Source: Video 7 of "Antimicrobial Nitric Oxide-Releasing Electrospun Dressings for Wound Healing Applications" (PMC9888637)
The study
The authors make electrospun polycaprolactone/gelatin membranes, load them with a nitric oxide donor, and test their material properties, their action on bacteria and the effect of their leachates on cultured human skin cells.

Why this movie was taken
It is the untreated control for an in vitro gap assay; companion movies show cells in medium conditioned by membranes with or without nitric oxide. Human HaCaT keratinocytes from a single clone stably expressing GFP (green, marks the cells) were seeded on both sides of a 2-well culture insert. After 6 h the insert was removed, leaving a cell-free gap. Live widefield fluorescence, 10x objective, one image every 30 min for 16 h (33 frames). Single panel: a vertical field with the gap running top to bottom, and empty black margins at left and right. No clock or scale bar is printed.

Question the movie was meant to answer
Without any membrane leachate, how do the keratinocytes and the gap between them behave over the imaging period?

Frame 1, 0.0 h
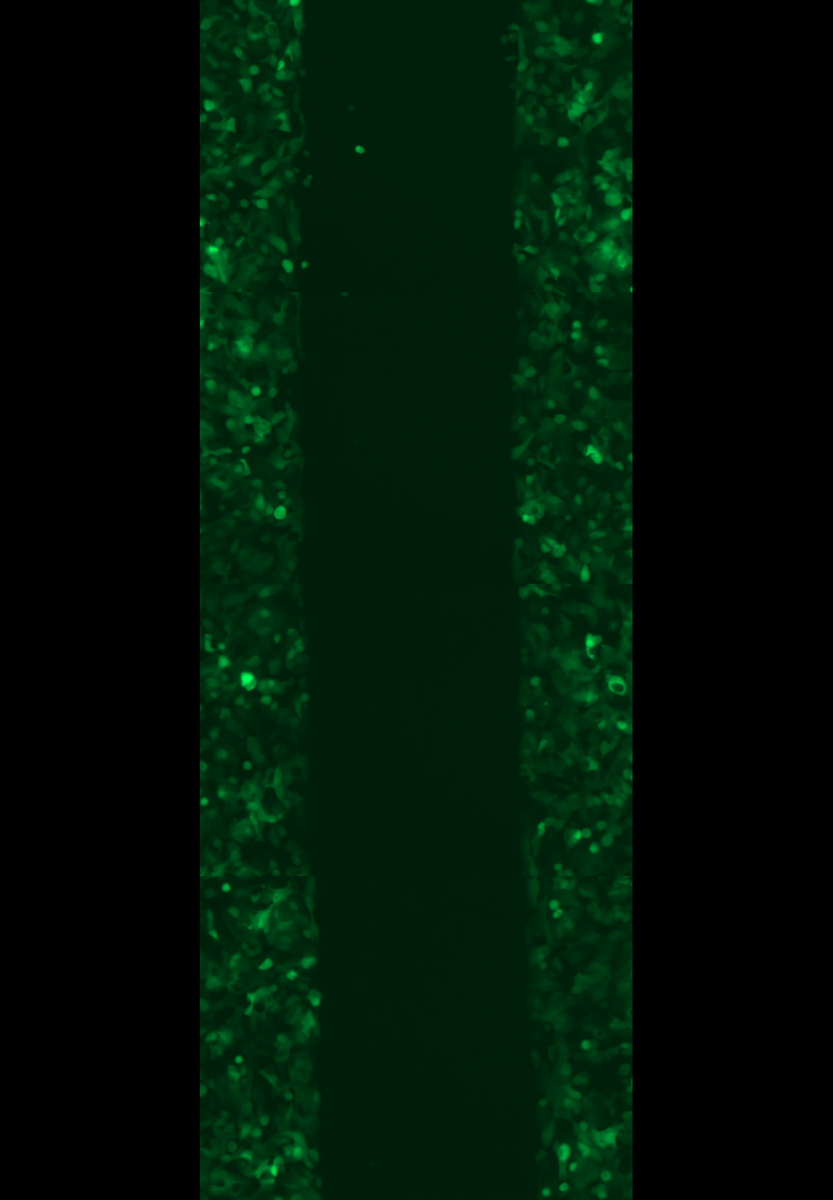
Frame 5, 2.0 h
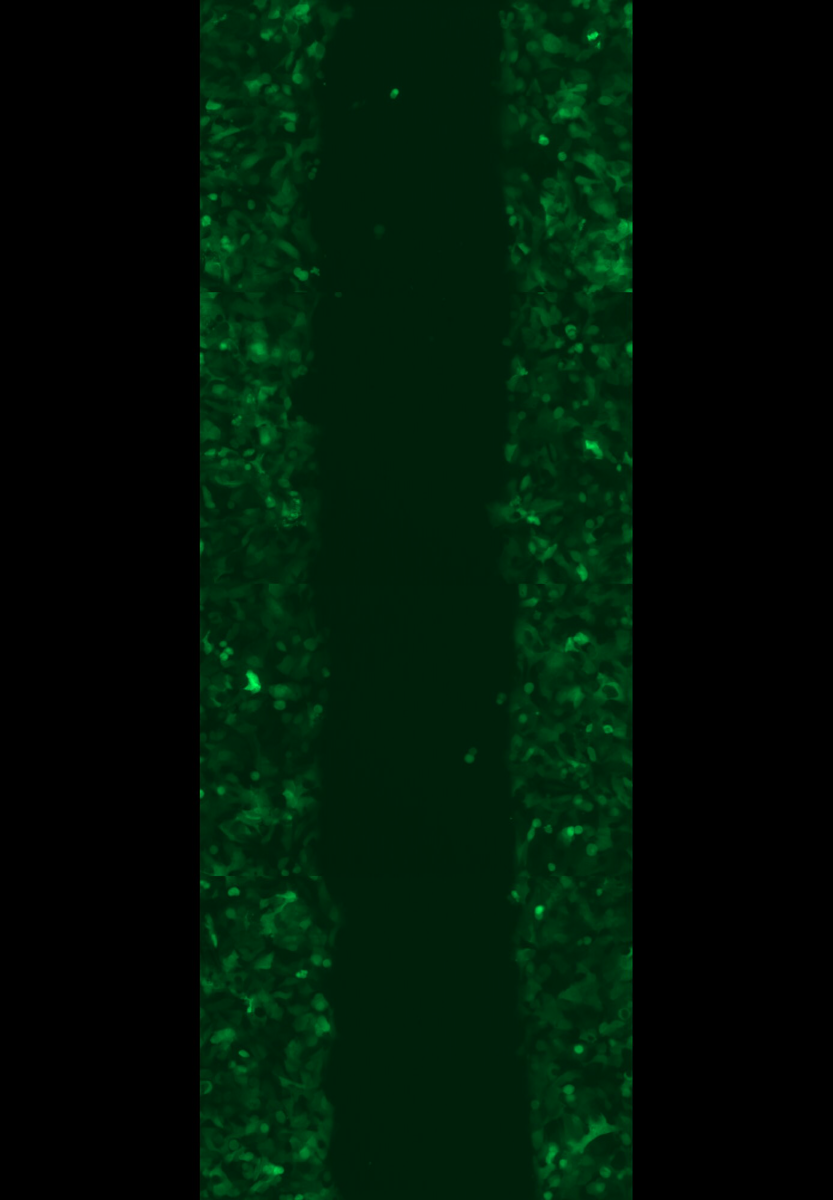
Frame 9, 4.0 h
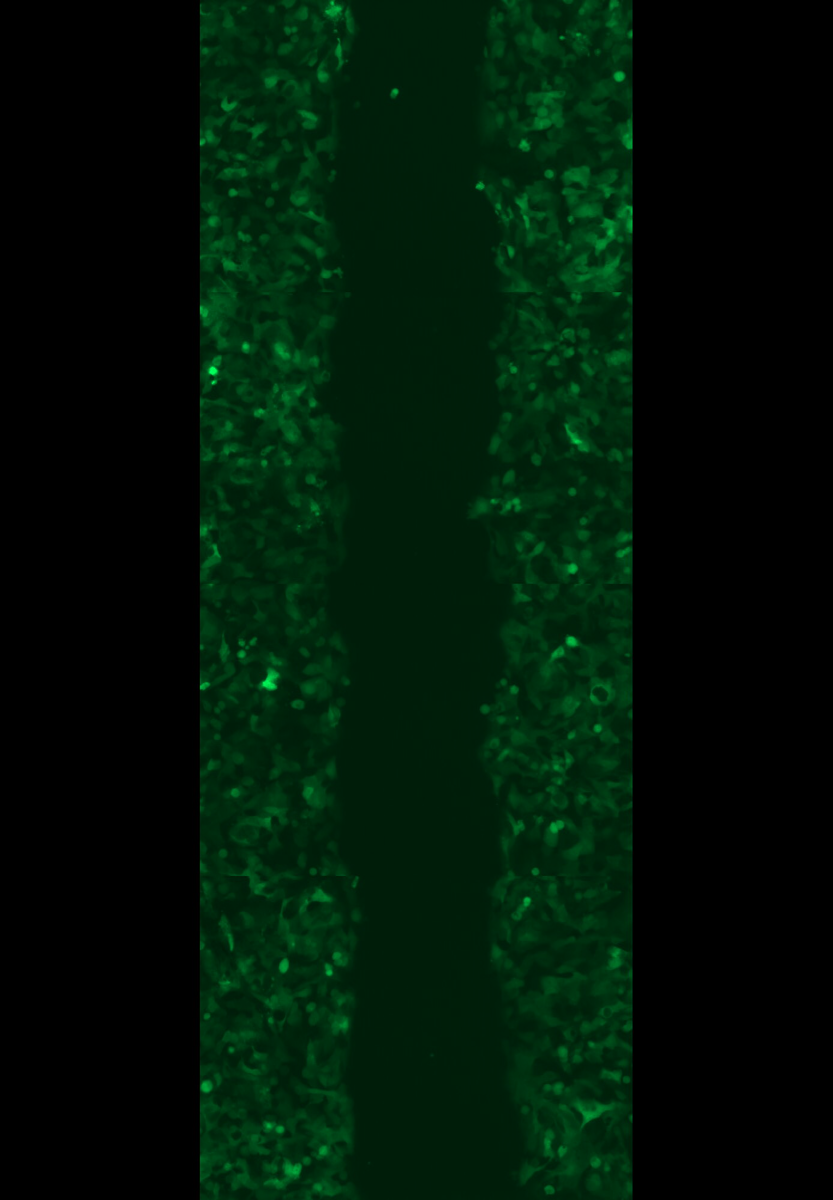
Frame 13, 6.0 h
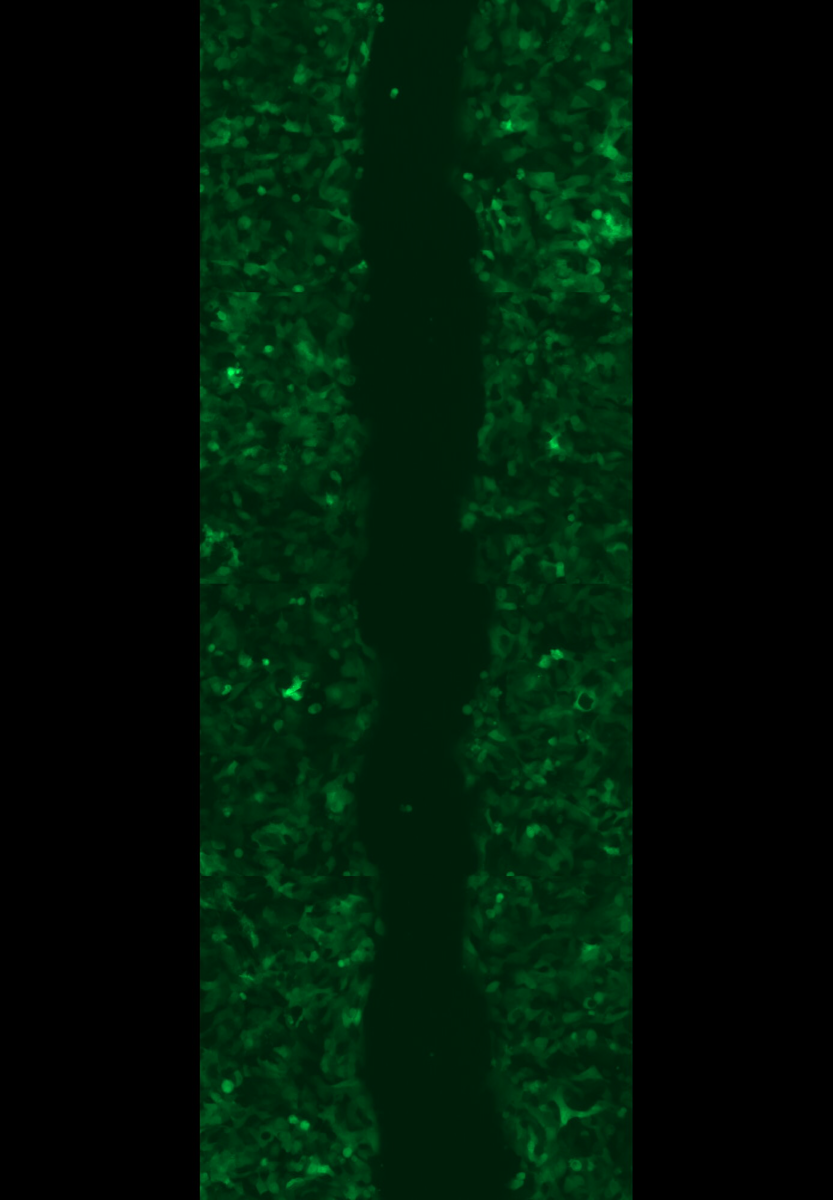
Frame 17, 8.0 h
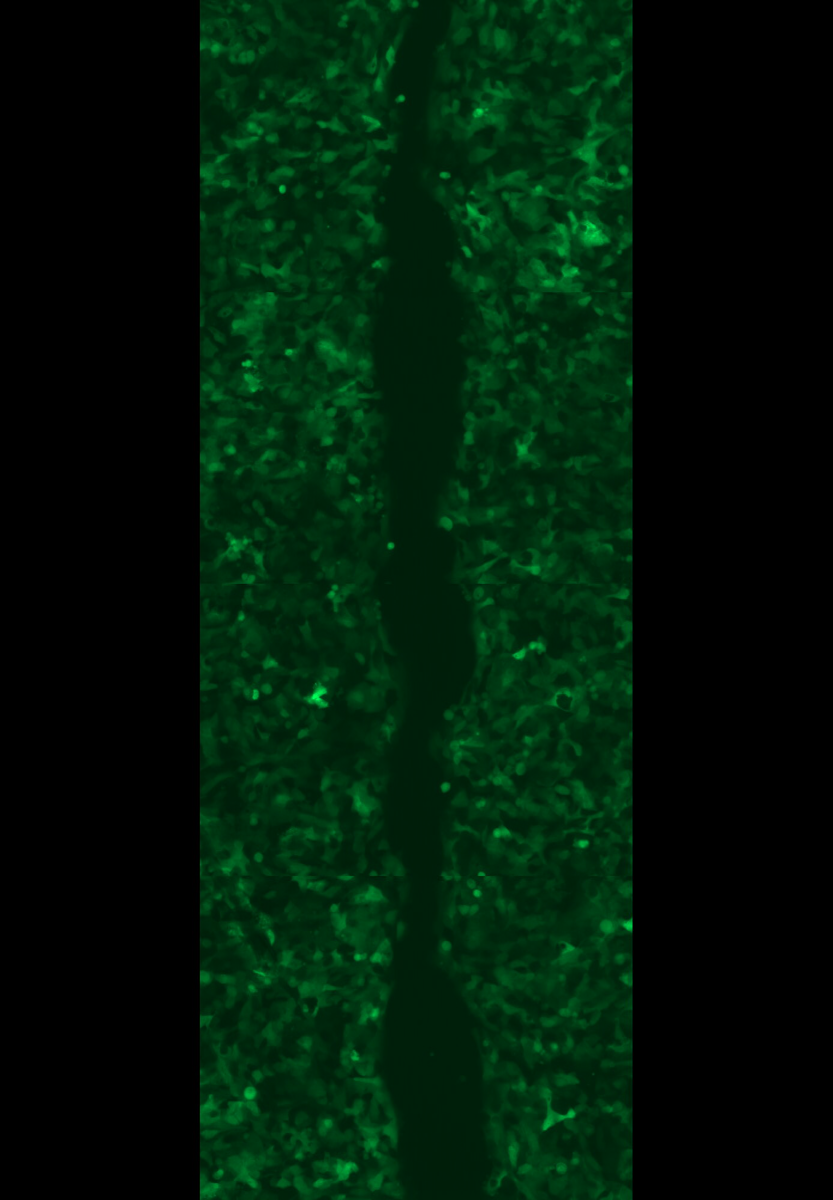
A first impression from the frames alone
A persistent ring-shaped structure rides with the sheet, and the pair that later divides and dies appears at about the same place. Frames: a thin bright ring with a dark centre, about one cell across or slightly more, is visible from 0 h to roughly 9 h and travels inward with the surrounding cells. Most round cells here divide, respread or disappear within a few frames, so this persistence is unusual. The notes do not mention it. At about 10.5-11.5 h a bright compact cell appears at or beside its expected position, is a pair by 12.0 h and fragments from 15.0 h. Knowledge: epithelial cells can enclose a neighbour (cell-in-cell, entosis) or hold a large vacuole, and cell-in-cell structures can disturb division. Inference: the ring may be a vacuolated or cell-containing keratinocyte that later tried to divide. The identity link is tentative because tracking between about 9 and 10.5 h is weak.

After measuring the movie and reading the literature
A hollow skin cell rides along, then crumples
In a healing sheet of skin cells, one ring-shaped object, probably a cell with a large hollow, travelled with its neighbours for ten hours and then collapsed within about an hour into a bright lump that broke up, and did not visibly divide.

What cannot be tested comes first. The movie has one colour, no depth and no death marker. Whether the hollow is a vacuole, an emptied cell-in-cell structure or a real hole, and whether the cell died, remains inference from one object.

That object is real. It is a ring in 21 of 21 frames from 0 to 10.0 h. Its cavity widens from about 9 to 13-14 pixels within 2.5 h and then mostly holds, roughly 27-34 um on an inferred scale, about twice the width of isolated rounded cells. From 4 h it moves as its neighbours do; before that the match is poor. It meets no stitch seam.

The first reader's tentative link is right: ring and later bright pair are continuous. At 10.5 h the ring is small with a bright cap, at 11.0 h a cap with remnants, at 11.5 h a compact bilobed lump at the same place. The lump holds at least as much GFP as the ring, although the sum is not constant.

Division is poorly supported. The lobes come from a collapsing hollow and do not separate or respread for about 2 h; three lobes follow at 14.0 h, then one round body with dim fragments. I did not measure a set of normal divisions for comparison. Breakup suggests death, but a round body remains at 16 h.

The hollow itself is less certain. Its floor is above the median dark hole of the sheet in 9 of 9 frames tested, which favours thin cytoplasm across it. But those holes were picked by a darkness threshold, which biases the test, and in 3 of 9 frames the ranges overlap. Late on, the lower wall is no brighter than the sheet. I therefore give a single cell with a giant cavity about 0.5 and an encircled hole about 0.3. Early dimming of the cavity would fit a dying engulfed cell, yet no inner body is resolved.

A second ring was found in 1 of 5 other movies (P25). It stays clear for 4.5 h and loses its closed outline at 6.0 h, with a dark cavity still visible for about an hour and no obvious death. The fatal-looking ending is thus 1 of 2 rings.

The source paper uses this assay for gap closure only and shows no image of the untreated control. Large vacuoles in adherent epidermoid cells during entosis, giant vacuoles in suspended, drug-treated cells and spontaneous vacuolation are known. What remains is one well-tracked case of a known kind.

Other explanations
1) Tissue hole encircled by one or several cells: about 0.3. For: weak lower wall late on, cavity overlapping the brighter holes in 3 of 9 frames tested, hole comparison biased. Against: GFP at least equal to the whole ring ends in one compact lump; cavity above the median hole in 9 of 9 frames. 2) Cell-in-cell with a dying inner cell (an origin for the cavity, counted within the best reading): about 0.2. For: cavity centre about 35 counts above gap at f1-3, dimming as it widens. Against: no discrete inner body resolved; dimming could be thinning cytoplasm or less blur as the cavity widens; published end stage has a shrinking vacuole and an outer cell that flattens again. 3) Attempted or failed division: about 0.1. For: bilobed at f24-28. Against: starts with cavity collapse, no separation or respreading for 2 h, then three unequal lobes. No counted set of normal divisions was measured for comparison. 4) Different cells at one place: about 0.05, against it the f22-23 intermediates. 5) Debris, defocus, stitching: under 0.05.

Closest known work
Nearest: PMC5624876 (opened by keyword): entosis in adherent A431 and MCF7, 1.5-2% of cells, large vacuole lasting many hours, inner cell degraded or released, outer cell rounds and later flattens. Same: large cavity in an adherent epithelial cell for hours. Differs: no inner cell shown here; the ring cell collapses. PMC11542918 (opened by keyword): giant unilocular vacuole in suspended, actin-inhibited cells; not formed in adherent cells; broken up and eliminated after reattachment. Differs: ours is adherent and untreated, and ends by collapse. PMC5342458 (opened by keyword): giant vacuoles can arise spontaneously and can accompany cell death. PMC10907354, PMC7822940, PMC9102690 (opened by keyword): entosis, mainly inner-cell fate. Left as new: only one tracked example in a migrating HaCaT sheet, with collapse of the ring cell.

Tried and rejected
Flood-fill cavity segmentation leaked in most frames; replaced by rays, whose f22 value is invalid. Ring detector ranked the main ring first by median score among main-movie tracks of at least 8 frames (55 over 21 frames), but a short P50 (si_004) track scored higher (64 over 8 frames), and it makes 78-272 detections per frame, so no rate is claimed. That P50 object is a bright patch with several small holes. The P25 ring's early dimming is weak when re-measured at the fitted centre (44-45 to 37-41). My first draft called the P25 event a collapse and the main ring's wall closed and brighter than neighbours; both are withdrawn. Searches for HaCaT cell-in-cell or giant vacuoles gave no direct match; titles and abstracts only.

